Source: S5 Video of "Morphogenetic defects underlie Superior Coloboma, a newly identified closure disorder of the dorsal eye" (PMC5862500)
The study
The authors examine how the dorsal (superior) side of the vertebrate eye takes shape, mainly in zebrafish embryos. They describe a groove there, the superior ocular sulcus, and compare it with the fissure on the ventral side of the eye.

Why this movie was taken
It is part of the basic description of the sulcus over time. It shows the eye of one live Tg(rx3:GFP) zebrafish embryo, with no treatment or mutation stated, starting at 22 hours post fertilization. The GFP labels the eye (optic cup and lens); here the confocal stack is drawn as a grey computed surface, cut, and seen from the dorsal side. S4 Video shows the same eye laterally. Single panel. The printed clock runs from 0 to 160 min, with about nine distinct images (about 20 min apart if evenly spaced). A scale bar is drawn but its length is not given. Elsewhere in the paper, red asterisks or arrows mark the sulcus or its edges. The caption defines Di as distal and Pr as proximal.

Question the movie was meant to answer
What happens to the shape and edges of the groove over time?

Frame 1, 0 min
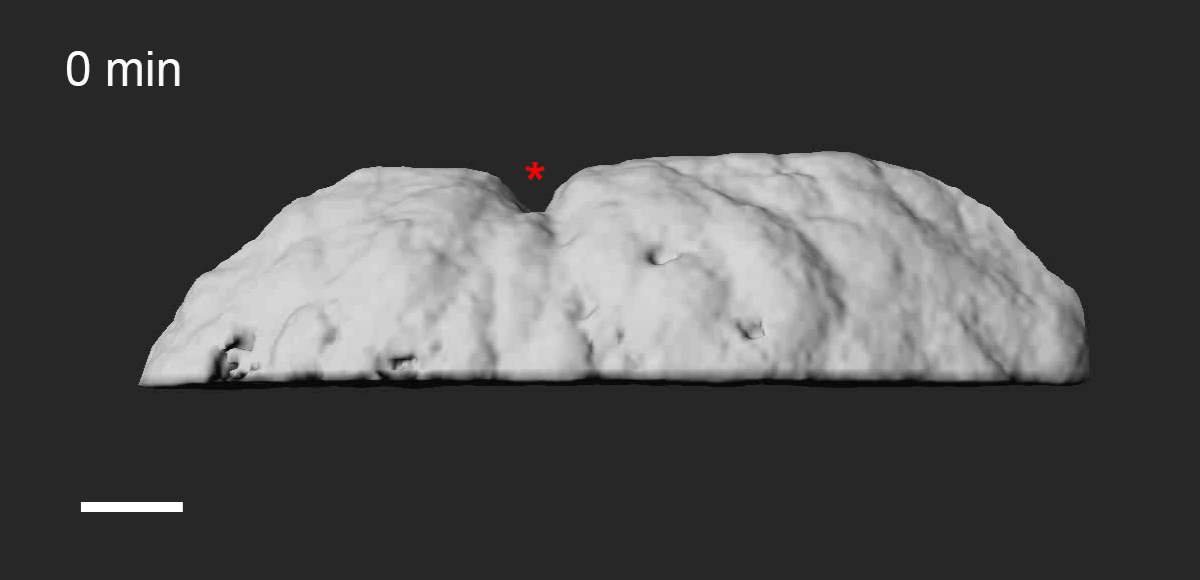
The embryonic eye is becoming a cup. In zebrafish at about 22 hours post fertilization, the neuroepithelium is folding around the lens, and cells flow from the outer layer over the nasal and temporal rims into the prospective neural retina, leaving static dorsal and ventral poles between the two streams (PMC4337729). The ventral pole holds the optic fissure, which admits vessels and later fuses. The superior ocular sulcus lies at the dorsal pole, where BMP signals from other work influence dorsal identity (PMC4852494). Rx3:GFP marks these eye cells and is rendered here as a surface, so the movie reports tissue shape rather than individual cells. The movie asks whether the sulcus edges hold apart, spread or meet in an untreated eye.

At the start the sulcus is already present: two rounded lobes drop into a steep notch in the distal, lens-side rim of the cup, about a fifth as deep as the visible eye. The lobes are unequal, so the notch sits off centre, and a faint depression seems to continue from it across the dorsal surface toward the proximal cut face. Tissue is continuous proximal to the notch, so the rim is indented and the cup is not split through. The small pits near the cut face are probably gaps in weak GFP signal. The groove formed before the movie, probably where the two flows leave the dorsal pole behind, a link others have proposed (PMC6395882).

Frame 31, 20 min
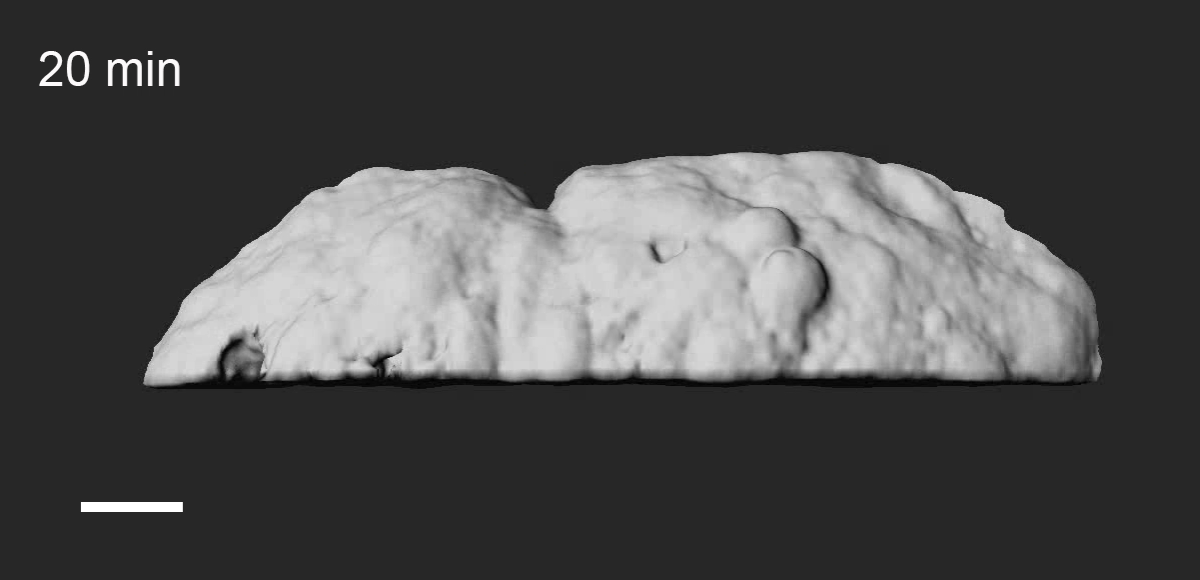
The two sides of the sulcus are drawing closer together. The smaller lobe's shoulder has rounded forward toward the larger lobe, whose edge has hardly moved, so the open, flat-floored notch is now a narrower V. Its floor is about as deep as before, perhaps slightly raised. The eye's overall profile is almost unchanged, so local reshaping of the margin explains this better than growth of the whole cup. Cells moving over the rim or bulging into the gap could push one edge forward, but the surface cannot separate these, and a small rotation of the eye could add to the apparent asymmetry. The edges have not fused: a clear cleft remains, with a shallow depression below it.

Two smooth, rounded bumps have appeared on the flank of the larger lobe, away from the sulcus. They could be rounded or extruded GFP-positive cells, or surface-fitting artefacts; one time point cannot tell, and they do not bear on the narrowing.

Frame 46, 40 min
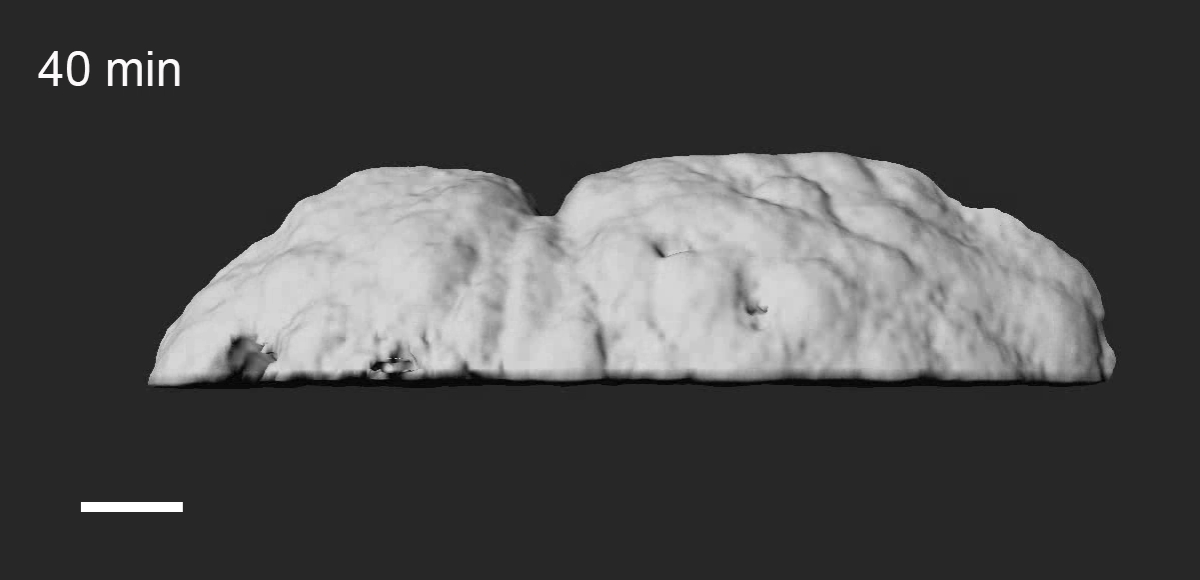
The sulcus has stopped narrowing and reopened to about its starting width, so its two sides are not closing steadily. The larger lobe's edge, steep and close to the gap at 20 min, now slopes back in a rounder shoulder, while the smaller lobe's edge has barely moved. Between them the floor is a little wider and flatter, and slightly deeper below the lobes. The narrowing at 20 min was therefore brief: the margins probably shift back and forth as neuroepithelial cells rearrange, though a slight tilt of the eye could contribute to changes this small. Tissue still bridges the groove proximally, with shallow furrows running from it toward the cut face.

The two bumps on the larger lobe are gone. The small pit near where they stood was already there at the start, so it is not a scar of cells that left. Loose or dying cells could have sat there briefly, but a surface-fitting artefact is equally possible. At that lobe's far end, the sharp step in the margin has softened, and the whole eye is scarcely wider, so reshaping remains local.

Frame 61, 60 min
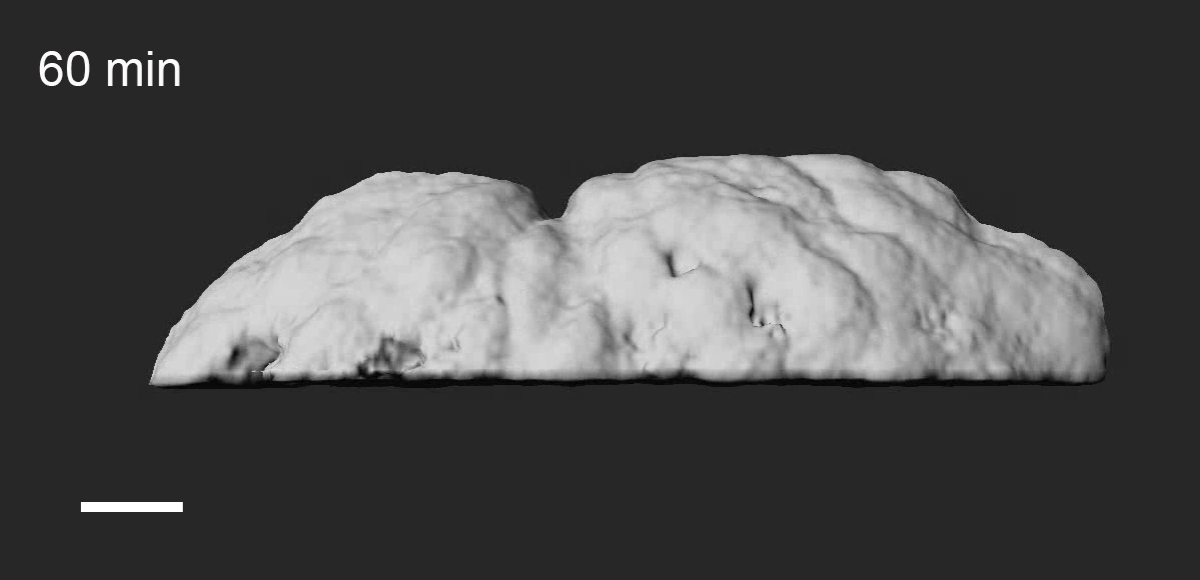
The sulcus stays open and has changed little: its lower half is about a tenth narrower, while its mouth is no narrower. The smaller lobe's shoulder reaches a little further over the gap, and the larger lobe's side stands slightly steeper, so the floor is a shorter saddle than at 40 min at nearly the same depth below the lobes. A change this small is close to what the surface fit can resolve, so it argues against steady closure without proving that the edges move to and fro. Tissue still bridges the cleft proximally, and a low ridge bounded by furrows runs from it toward the cut face.

The smaller lobe's shoulder, the notch and a pit on the larger lobe have all shifted the same way, while the eye's base has hardly moved. A slight roll of the eye could produce this, or rim tissue could be sliding as a sheet, so part of the narrowing may be a change of viewing angle. The larger lobe's folds look sharper and its far shoulder has bulged outward, which suggests that the neuroepithelium is still reshaping locally, though this surface cannot show which cells move.

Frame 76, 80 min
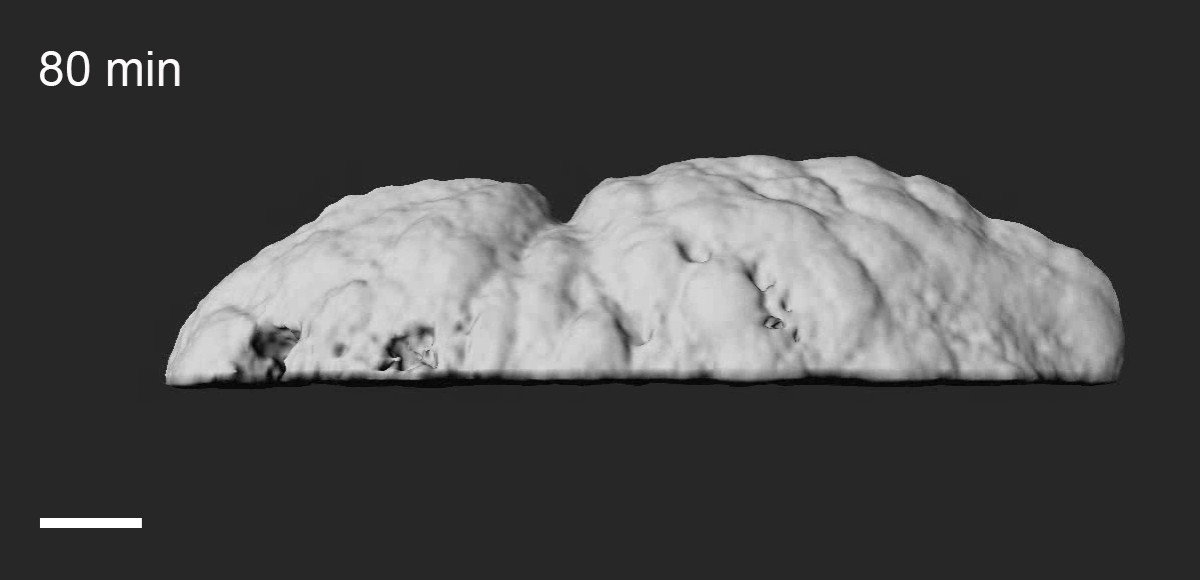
The sulcus persists as an open cleft and is, at matched depths, the narrowest so far, because the smaller lobe's edge now rises very steeply from the floor. That lobe's broad top has meanwhile sunk by about 4%, so the lobes look more unequal and the mouth looks wider without its edges having moved apart. The larger lobe's side has kept its place and slope through most of the depth of the cleft, slackening only near the top. Cells may be leaving or flattening at the smaller lobe's rim, though a slight tilt of the eye could also lower one crest. The steeper edge without contact again fits local reshaping of the margin, not fusion.

The whole eye is displaced but no wider, so growth is not pulling the edges apart. Tissue still joins the lobes proximal to the notch, and the ridge and furrows running from it persist, supporting a stable fold in the cup wall. The openings near the smaller lobe's cut face are larger; weak GFP or a shifted cut plane explains them as readily as cell loss.

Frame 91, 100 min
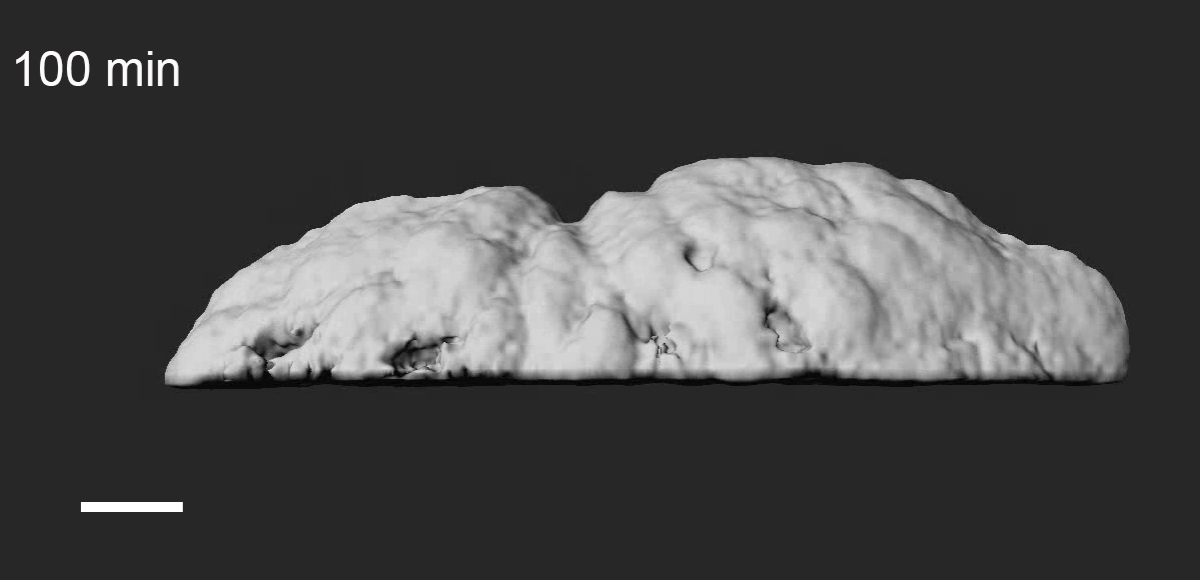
The sulcus is opening out into a broader, shallower groove, with both margins receding while its floor stays at about the same height. At a matched height above the floor its mouth has gone from about 5% to 8% of the eye's width, the first clear widening beyond the starting state. The smaller lobe's edge, very steep at 80 min, now slopes down to the gap, and the floor has flattened into a short saddle. The larger lobe's shoulder has dropped into a low shelf beside the cleft, with its main crest set further back. The smaller lobe's top has sunk further, which accounts for the shallower look on that side. Because both sides slackened and the eye is scarcely wider, rearrangement of cells at the margin explains this better than whole-cup growth or a simple roll. Cells could be spreading away from the edges or flattening there, but the surface cannot tell these apart.

One interval does not make a trend, though the shelf is larger than the earlier fluctuations. The bridging tissue and its ridge persist, so the groove is neither fusing nor splitting. The openings along the cut face have changed shape again, which fits patchy GFP there.

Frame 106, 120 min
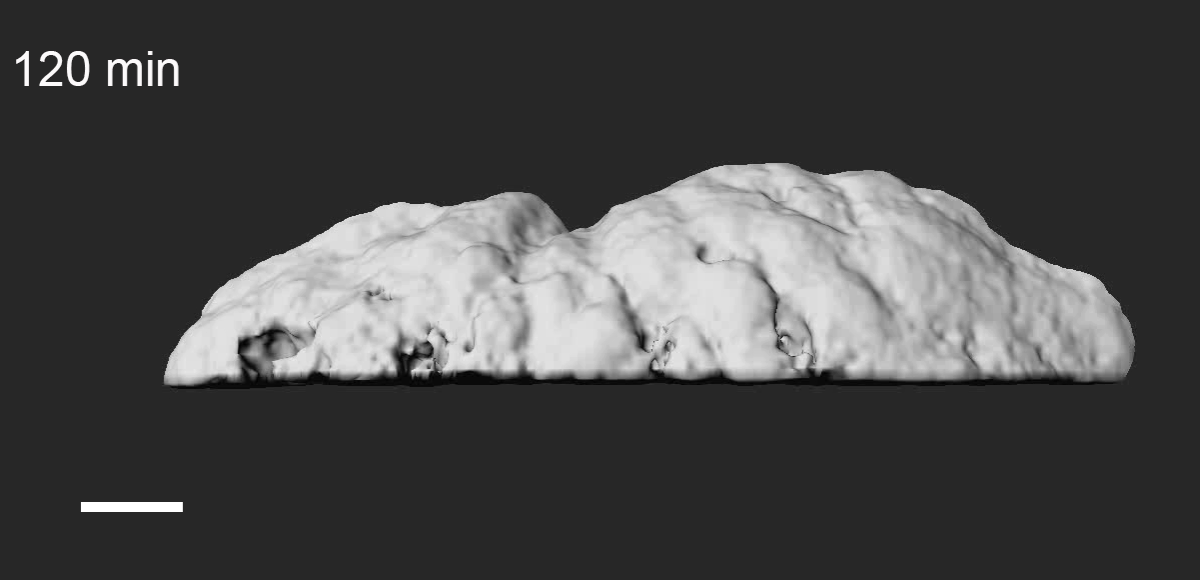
The sulcus keeps opening, but now from one side only. The larger lobe's shelf beside the cleft has merged into a long, gentle slope up to its crest, widening the mouth, while the smaller lobe's edge has become rounder and steeper again close to the floor. The retreat of the smaller lobe at 100 min was therefore at least partly a fluctuation, whereas the larger lobe's margin has slackened over two successive intervals. That makes slow opening more plausible, probably as neuroepithelial cells on that side flatten or shift away from the gap, although tilt could contribute.

The floor and both crests have dropped by similar small amounts, so the groove is hardly deeper relative to its lobes. The eye is barely wider, and a slight shift of the eye or cut plane could explain the lower profile. Proximal to the cleft, the bridging ridge looks broader, with sharper furrows on both sides: the cup wall remains continuous but folded, with no sign of fusion or splitting.

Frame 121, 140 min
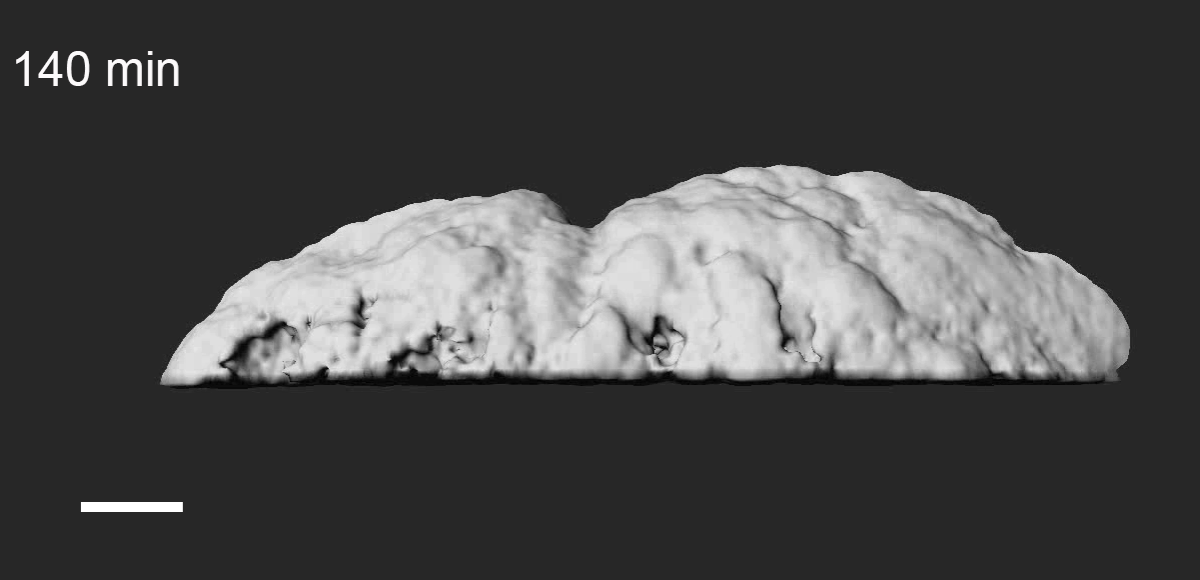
The sulcus is still open, and its mouth is about as wide as at 120 min. The larger lobe's long slope has kept its place, so its slackening has paused without reversing. The change is on the other side: the smaller lobe's lower edge has extended a little toward the gap and become less steep, and the lowest point of the groove has shifted by nearly 2% of the eye's width toward the larger lobe. The larger lobe therefore seems to rise more directly from the floor, although its edge has not come back. A pit on that lobe has hardly moved, so a local shift of tissue at the smaller lobe's foot explains this better than a roll of the whole eye. The floor remains a short saddle at about the same depth.

Proximal to the notch, a smooth trough now runs toward the cut face where the bridging ridge had been, and a rounded bulge stands on its larger-lobe side. The ridge may have shifted toward that lobe, or cells may have bulged there; a small tilt could also change which folds show. The wall remains continuous, and the eye is no wider. Larger openings along the cut face still fit patchy GFP better than tissue loss.

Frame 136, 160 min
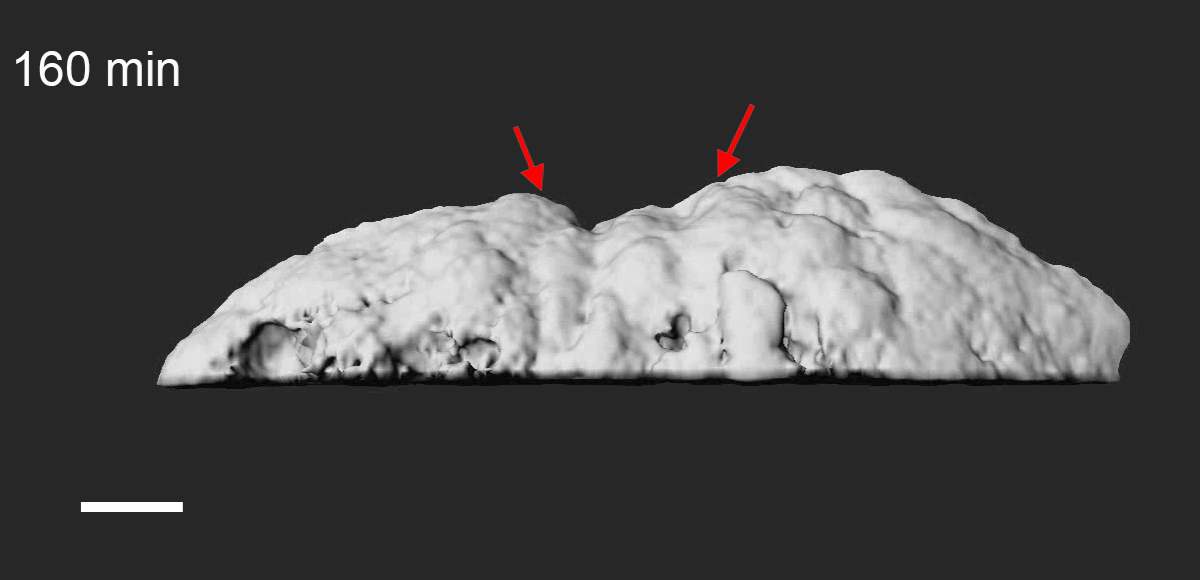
The sulcus is opening again, clearly, because the larger lobe's margin has sunk. The slope of 140 min has dropped into a low shelf beside the cleft, with a second rise to the crest further back, so the mouth has widened by about half in this interval. The shelf resembles that of 100 min but is broader, and compared with the steep-sided notch at the start, the larger lobe's margin has slackened overall. The arrows mark edges about twice as far apart as the shoulders at 0 min.

The smaller lobe slopes more roundly into the gap near its top, and the floor is a narrow V at almost the same height. The groove is thus broader at its mouth but no wider at its bottom and not clearly deeper. The eye is no wider than at 140 min, so local flattening or displacement of neuroepithelial cells probably explains this better than overall growth, though tilt could contribute and individual cells are not resolved. Proximal to the notch, the folded wall remains continuous. Over 160 min the edges neither fuse nor split the cup; after early fluctuations they separate, mostly from one side.

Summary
The zebrafish optic cup forms as neuroepithelium folds around the lens and cells flow over its nasal and temporal rims, leaving a static dorsal pole (PMC4337729) where others place the origin of the dorsal groove (PMC6395882). Rx3:GFP marks this tissue, and the rendered surface reports its shape. At 0 min (22 hours post fertilization) the superior ocular sulcus is already a narrow, steep-sided notch in the distal rim between two unequal lobes. It narrows at 20 min, reopens at 40 min, and narrows slightly again, to its tightest at 80 min, without its edges joining. From 100 min it broadens, mainly because the larger lobe's margin slackens into a shelf or long slope; widening pauses at 140 min and is strongest at 160 min. Both crests and the floor sink, the smaller lobe's top most (about a fifth), but the eye is only about 3% wider, so overall growth cannot account for the opening. Local cell rearrangement or flattening probably does, though tilt may contribute. The cup wall stays continuous proximal to the notch throughout.

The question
The sulcus widens as its edges move apart and their slopes soften. At a matched height above the floor the mouth grows from about 8% to 16% of the eye's width, and the arrowed edges at 160 min stand about twice as far apart as the shoulders at 0 min. The change is at the mouth: the bottom of the cleft is no wider than at the start. The groove does not deepen: relative to the larger lobe its depth is similar, and relative to the smaller lobe it is shallower. It neither fuses nor disappears, and the lateral view of the same eye also shows the groove broadening without its sides meeting. Other work sees a vessel sprout over the dorsal retina, the future dorsal radial vessel, from 22 to 23 hours (PMC4406013), so the open groove could serve as its path, though no vessel is labelled here. The movie answers the question for one eye, with early fluctuation, possible tilt and no view of the later fate or the cells responsible.

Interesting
First, the larger lobe's margin accounts for roughly three quarters of the widening, while the lower part of the smaller lobe's edge stays comparatively steep. Rim flow or tissue stiffness could differ between the nasal and temporal sides. I am moderately confident in the asymmetry, not in its cause. Several eyes, registered to the lens, with nuclei tracked on both margins would test it.

Second, the smaller lobe's broad top sinks much more than its lip beside the groove, so the lip becomes its highest point by 100 to 120 min. This need not mean that cells moved toward the groove: rim tissue could be thinning, or the eye could be tilting or shifting through the imaged depth. Confidence in the cause is low. Photoconverting patches of this lobe and measuring rotation from fixed landmarks would separate these.

Third, openings near the proximal cut face enlarge through the movie, most under the smaller lobe. Local loss of Rx3:GFP could mark cells changing fate or dying, but weak signal deep in the stack or a shifted cut is likelier. Raw slices, a membrane label and a cell-death marker would distinguish them.

